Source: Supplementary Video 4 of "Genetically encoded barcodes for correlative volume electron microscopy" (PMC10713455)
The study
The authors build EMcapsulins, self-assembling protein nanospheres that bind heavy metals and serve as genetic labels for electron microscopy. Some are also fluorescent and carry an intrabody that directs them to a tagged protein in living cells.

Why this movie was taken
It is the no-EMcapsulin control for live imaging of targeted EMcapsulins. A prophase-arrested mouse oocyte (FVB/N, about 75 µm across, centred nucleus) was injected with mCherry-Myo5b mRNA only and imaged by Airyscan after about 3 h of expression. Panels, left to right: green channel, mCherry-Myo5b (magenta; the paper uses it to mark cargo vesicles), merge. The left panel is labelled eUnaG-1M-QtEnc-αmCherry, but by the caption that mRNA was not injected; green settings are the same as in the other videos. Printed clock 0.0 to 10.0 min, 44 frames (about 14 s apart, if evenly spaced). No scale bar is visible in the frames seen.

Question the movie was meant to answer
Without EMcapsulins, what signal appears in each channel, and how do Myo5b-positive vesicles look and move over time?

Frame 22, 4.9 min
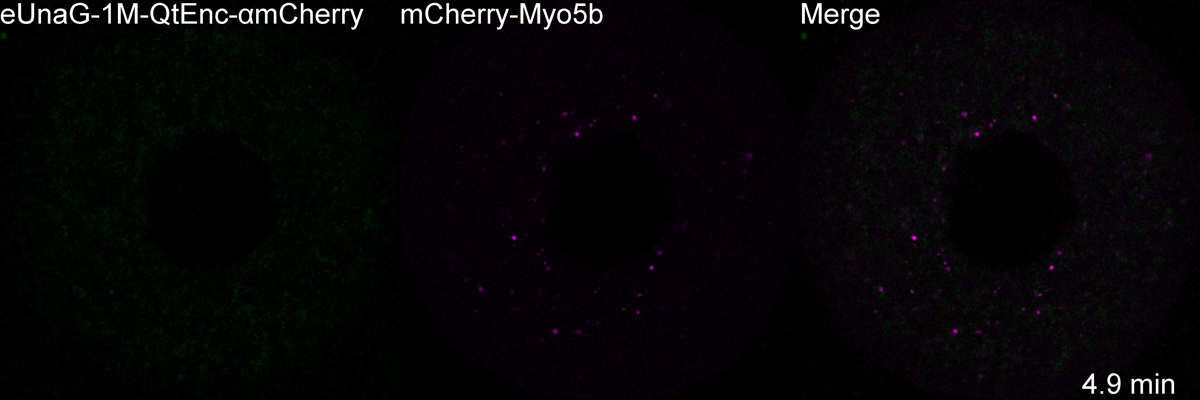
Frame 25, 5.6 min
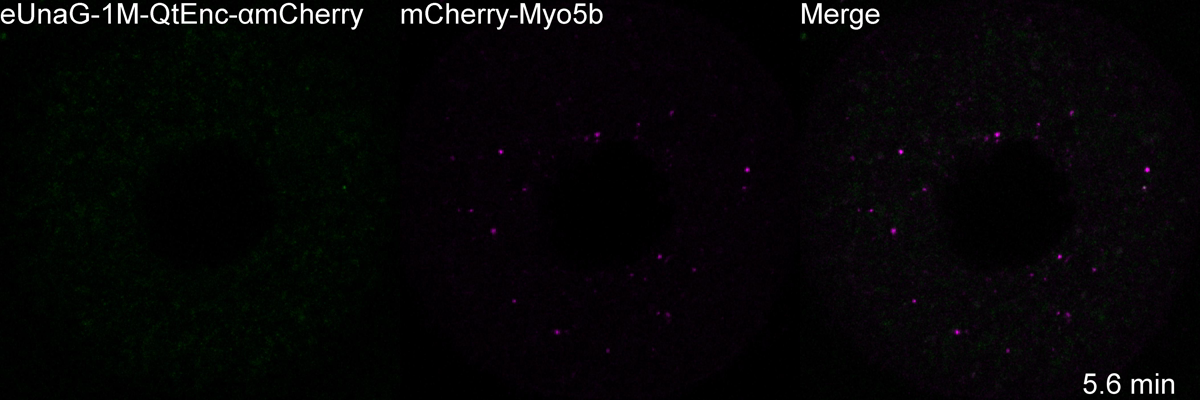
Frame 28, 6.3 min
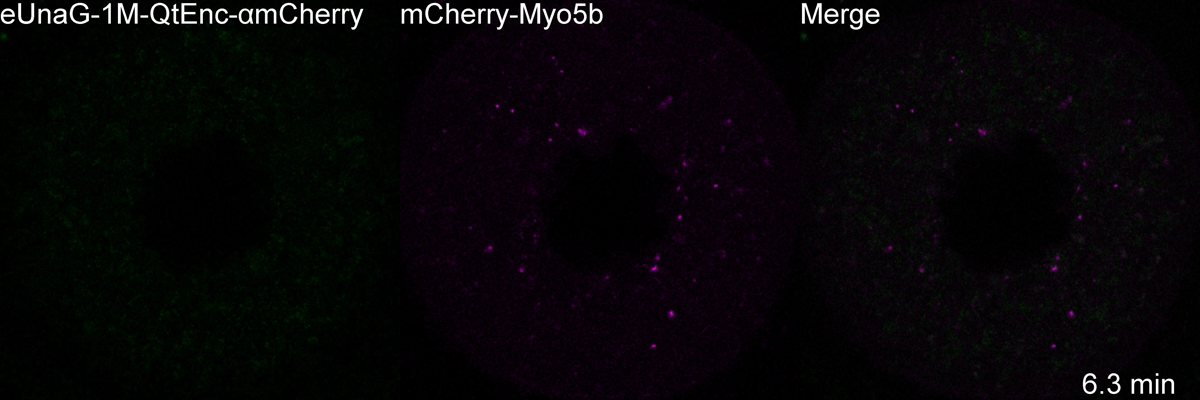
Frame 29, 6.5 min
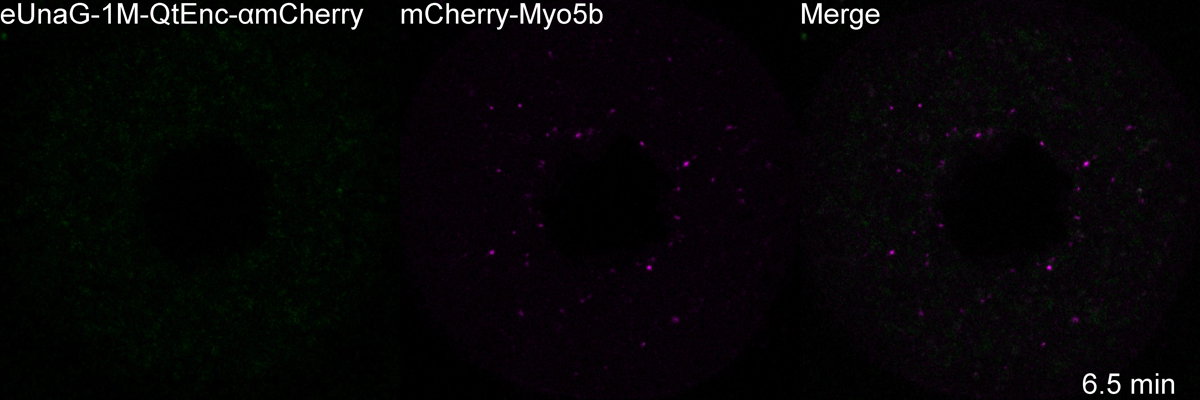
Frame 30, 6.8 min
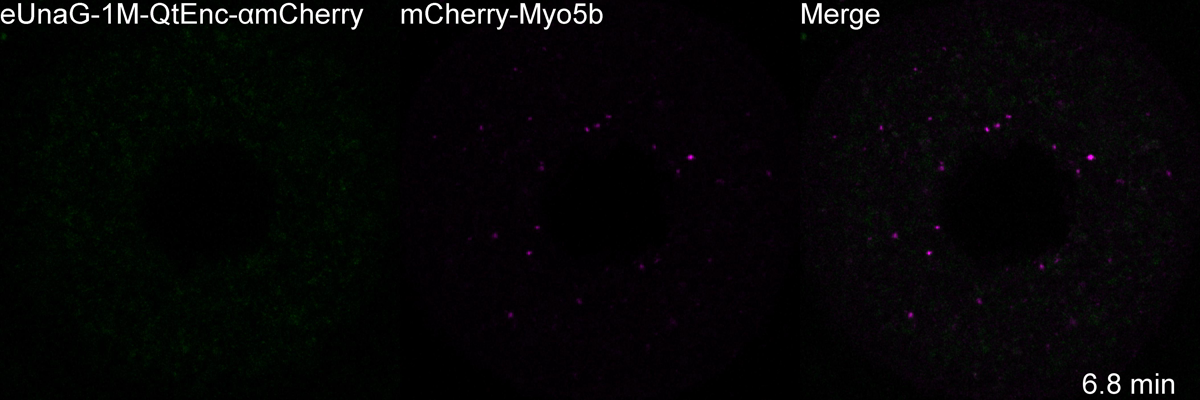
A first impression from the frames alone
A long-occupied Myo5b site lies beside the persistent nuclear-envelope notch. Seen: from about 4.9 to 9.3 min one or more Myo5b bodies occupy nearly the same place at the upper nuclear edge (pair, elongated body, row of three, diffuse body, single bright punctum, pair again), while most puncta elsewhere turn over. The envelope notch is in this neighbourhood, deeper from about 5.8 min and deepest near 7.7-7.9 min. Established: actin and myosin-V vesicles agitate the oocyte nucleus in earlier work. Inference: the indentation may trap vesicles, a vesicle/actin focus may press on the envelope, or one perinuclear structure (actin, an organelle or a microtubule-organising centre) may hold both. The earlier notes describe the carriers and the notch but do not treat the shared site as one phenomenon. One section and one oocyte allow coincidence.

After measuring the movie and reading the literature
Nuclear dent and lingering vesicles: no general link
In one mouse egg cell the nucleus kept a dent up to about 5 micrometres deep for roughly four minutes while bright motor-carrying vesicles lingered just outside it, but across five cells dents were as often poor as rich in vesicles, so the pairing may be chance.

Cause cannot be tested here: the movie has one plane and no actin, lamin or organising-centre marker. The one test of a link that could be run was not significant.

What is seen is real. The nucleus of this control oocyte carries an upper-left indentation of at least 10 px in 17 of 17 frames from 24 to 40, reaching 25 px, about 5 um, in frames 34-35. A shallower dent was there from the start. One of the ten brightest Myo5b puncta lies close by in 18 of 20 frames from 22 to 41, more persistently than frame-wise rotation gives (12-15 of 20 against 95th percentiles of 7-10). It is not one traceable body, and it is not unique: three other sites score 12-13 of 20 and Video 5 reaches 16.

Does the site belong to the notch? A first correlation said so (p=0.02), but concave sectors contain more cytoplasm. Normalised by area, r=0.097 and p=0.10; without the notch sector nothing remains. In the other four oocytes zero-lag p is 0.22-0.63. Over five movies, 17 of 35 mean dents have more spots than average, 10 of 19 in the Myo5b cells. No punctum was found within the notch in 28 of 28 frames, and 21 of 25 bright bodies sat 7-16 px beyond its mouth.

Some results point the other way. The notch is the deepest and the most spot-rich dent of the second half. Spots-first lags give p=0.03 here, dent-first lags p=0.00 in Video 5; over all lags these become 0.11 and 0.19, while Video 2 gives 0.032 before correction for five movies. The positive control was always detected when 30% of spot signal followed dents, but in only 7 of 20 runs at 20% in this movie. A weak link is not excluded. I put coincidence at about 62%.

Dents of 17-20 frames occur in 3 of 4 other movies, including two RAB11A movies, and mouse oocyte nuclei are known to be dented by cytoplasmic forces, 2.7 um on average. The fold also holds mCherry but little green background, which could be organelle-poor cytosol or an oblique envelope.

The source paper plots vesicle volume and speed only. What is new is one paired event in one cell; 3D imaging of many oocytes would decide it.

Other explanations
A. Myo5b/actin focus presses on or holds the notch (~12%). For: joint rise; bodies of rank 1-4 in frames 22-25, about when the notch deepens from frame 24; spots-first lag p=0.03 uncorrected; trapped vesicles pushed onto the mouse oocyte nucleus make invaginations (PMC9424315). Against: 21 of 25 bodies lie 7-16 px outside the hull and none inside the notch; p=0.11 over all lags; Video 5, the other Myo5b cell, leans to the opposite order.
B. The dent collects or retains vesicles (~8%). For: sector spot intensity is high late, frames 36-41; dent-first lags in Video 5 p=0.00 uncorrected, 0.19 over lags. Against: none seen inside the notch; the dent at 10 deg has 0.34 times mean spots.
C. One hidden perinuclear structure holds both (~10%). For: in frames 24-40 the notch keeps 0.54-0.83 of cytoplasmic mCherry but 0.08-0.59, mostly 0.1-0.3, of green background; the green edge is set back more there (0.30 vs 0.56 at +2 px; 0.59 vs 0.86 at +6 px). Against: an oblique envelope and different channel blur could do the same; no marker.
D. Oblique section or Z shift alone makes the notch (~8%). For: one plane. Against: it lasts 17 consecutive frames; not decisive.

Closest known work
Nearest: PMC9424315 (opened at keyword passages). Same: mouse oocytes, actomyosin stirring agitates the nucleus, mean deformation amplitude ~2.7 um in fully grown oocytes, time-lapse invaginations, and trapped vesicles pushed in to make them. Differs: no Myo5b label in the passages read; our dent reaches ~4.8 um and lasts ~4 min. PMC7054987 (opened at passages): Myosin-Vb-driven, actin-positive vesicles centre the nucleus by an activity gradient; notes F-actin enrichment at the envelope. Differs: collective push, not a local site. PMC5021521 (abstract only): Spir and myosin V on Rab11 membranes. Left as new: only the pairing of one minutes-long dent with one lingering Myo5b site, n=1, not shown to be causal. Almonacid 2015 and 2019 work was not opened.

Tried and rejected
A first spot summary used a wrong region and title-text edges gave false 20/20 occupancy; corrected in a check. A hull-based correlation gave r=0.163, p=0.02 (main), 0.107, p=0.00 (Video 5) and 0.064, p=0.03 (Video 2) at zero lag; concave sectors hold more cytoplasm, so it was biased, and area normalisation gave p=0.10, 0.27, 0.22. Two-channel segmentation blurred the notch; replaced by spot-suppressed mCherry. My first draft called lags flat without testing each lag; a check shows some uncorrected p<=0.03, none below 0.03 after taking the maximum over lags. My first draft also compared an observed 13/20 with a null made with another radius; corrected here.

